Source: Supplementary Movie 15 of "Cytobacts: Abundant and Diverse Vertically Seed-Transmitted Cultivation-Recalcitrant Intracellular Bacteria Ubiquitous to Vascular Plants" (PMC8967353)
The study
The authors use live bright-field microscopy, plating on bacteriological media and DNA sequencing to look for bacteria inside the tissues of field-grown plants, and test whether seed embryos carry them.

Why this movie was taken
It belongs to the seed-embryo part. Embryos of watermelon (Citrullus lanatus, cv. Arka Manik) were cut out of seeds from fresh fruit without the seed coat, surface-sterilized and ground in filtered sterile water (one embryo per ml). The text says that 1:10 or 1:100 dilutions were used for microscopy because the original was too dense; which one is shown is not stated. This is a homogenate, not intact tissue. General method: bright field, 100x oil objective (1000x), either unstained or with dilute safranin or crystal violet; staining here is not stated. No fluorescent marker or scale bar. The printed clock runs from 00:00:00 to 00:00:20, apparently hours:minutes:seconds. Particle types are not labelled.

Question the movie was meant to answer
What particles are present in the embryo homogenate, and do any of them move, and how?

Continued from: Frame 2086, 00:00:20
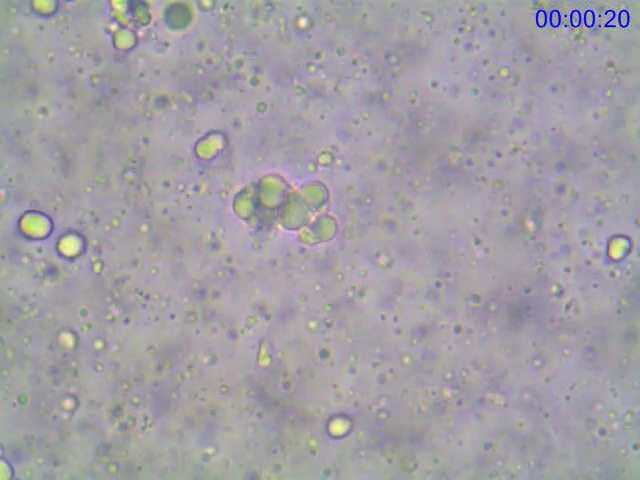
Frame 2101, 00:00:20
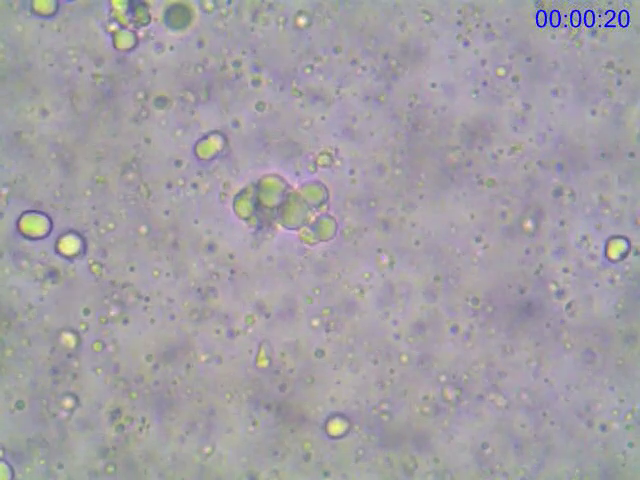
The embryo's freed reserves show no new behaviour in this last fraction of a second: fine particles jostle, while large bodies stay almost still. One small dark particle below the cluster moves about its own diameter in one direction, whereas another near the oval body's neighbour shifts slightly the opposite way, so Brownian motion explains them better than a shared current. The packed cluster and the barrel-shaped body hold position, but the oval body, its neighbour and other single spheres slip very slightly the same way. The cluster's greater size may damp its jostling or it may grip the glass. The barrel tilted only a moment ago, so its stillness now is no sign of firm attachment, and slips this small could be chance.

The round body just above the cluster now looks like several tiny granules, probably clumped oil bodies, debris or cocci; a small focus change could account for this.

No sphere merges or swells, and no particle makes a traceable swimming run. The movie therefore documents passive motion in a reserve-rich homogenate, but cannot show whether bacteria are present.

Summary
A watermelon embryo stores reserves for germination, mainly, in cucurbit seeds generally, as oil bodies and protein bodies. Grinding freed them into water, where the smaller ones jostle within a slow shared drift and the larger ones hardly travel. At 00:00:00–00:00:02 small particles shift irregularly around near-stationary spheres. At about 00:00:04–00:00:06 the focus reaches a crowded layer of smooth, round bodies of graded sizes, probably oil drops kept apart by remnants of their oleosin–phospholipid coat. At 00:00:07–00:00:12 it passes to a sparser layer of larger, loosely settled bodies and pairs, probably including protein bodies; a loose patch of granules is carried across one of them and emerges on its far side. Between about 00:00:14 and 00:00:18 the slide is moved, exposing a piece of ruptured cell with smooth bodies embedded in granular material, then a packed cluster. At 00:00:20 the cluster holds together while fine particles jostle and a two-lobed body turns. No merging, swelling or breakdown was visible; most changes in appearance came from focus or slide movement.

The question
The movie answers this partly. The homogenate contains smooth spheres of many sizes (00:00:05), settled oval or angular bodies, pairs and granular material (00:00:10), a packed cluster (00:00:20) and abundant fine particles. Oil bodies, protein bodies and cell debris are the likeliest identities, but nothing labels them; a companion study of such homogenates read the larger bodies as plastids, mitochondria and possibly starch grains [PMC8634838]. Small particles do move, in two passive ways. They jostle with a spread that grows nearly in proportion to time, as Brownian motion predicts, and they drift together, at first by about a tenth of a large settled sphere's diameter per second. The shared streaking at 00:00:17 is slide movement. In the two steadiest stretches (00:00:00–00:00:02 and 00:00:18–00:00:20) no straight run could be confirmed, although simulated runs of one to two sphere diameters per second were readily recovered, and probable swimmers stood out in a suspension of rods in the paper's Movie 1. The companion study reported profuse motile bacteria in diluted embryo homogenate, but no cultivable ones [PMC8634838]; the motion here does not require swimming. Slow, brief or out-of-focus swimmers could still be missed. Bacteria, especially non-motile cocci, are neither shown nor excluded.

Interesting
1. The reserves may sort by density. Round spheres crowd one depth (00:00:05), and oval or angular bodies lie at another (00:00:10), suggesting buoyant oil and sinking protein bodies. The focus order puts the round spheres nearer the objective, so they float if the stand is upright, like the Leica DM2000 named in the companion study [PMC8634838]. Confidence is moderate, because the stand used here is not stated. Nile red or BODIPY for oil, a protein stain, and z-stacks with the slide upright and inverted would test it.

2. Some smooth bodies stay packed, with borders visible between most of them (00:00:20), and others stay embedded in granular material (00:00:17). They may be protein bodies held by remnants of one cell. Confidence is moderate; clumping after grinding is possible. Membrane, protein and wall stains on gently broken and fully ground embryos, or electron microscopy, could distinguish these.

3. Touching spheres remain separate, so surface coats may survive grinding; in other oilseeds, oleosins prevent oil bodies from coalescing [PMC6914826]. Confidence is low to moderate, because contacts were followed for seconds at most, some apparent contacts lay at different depths and some bodies may be protein. Protease treatment, which should strip oleosin, followed by longer filming of lipid-stained drops would show whether they then merge.

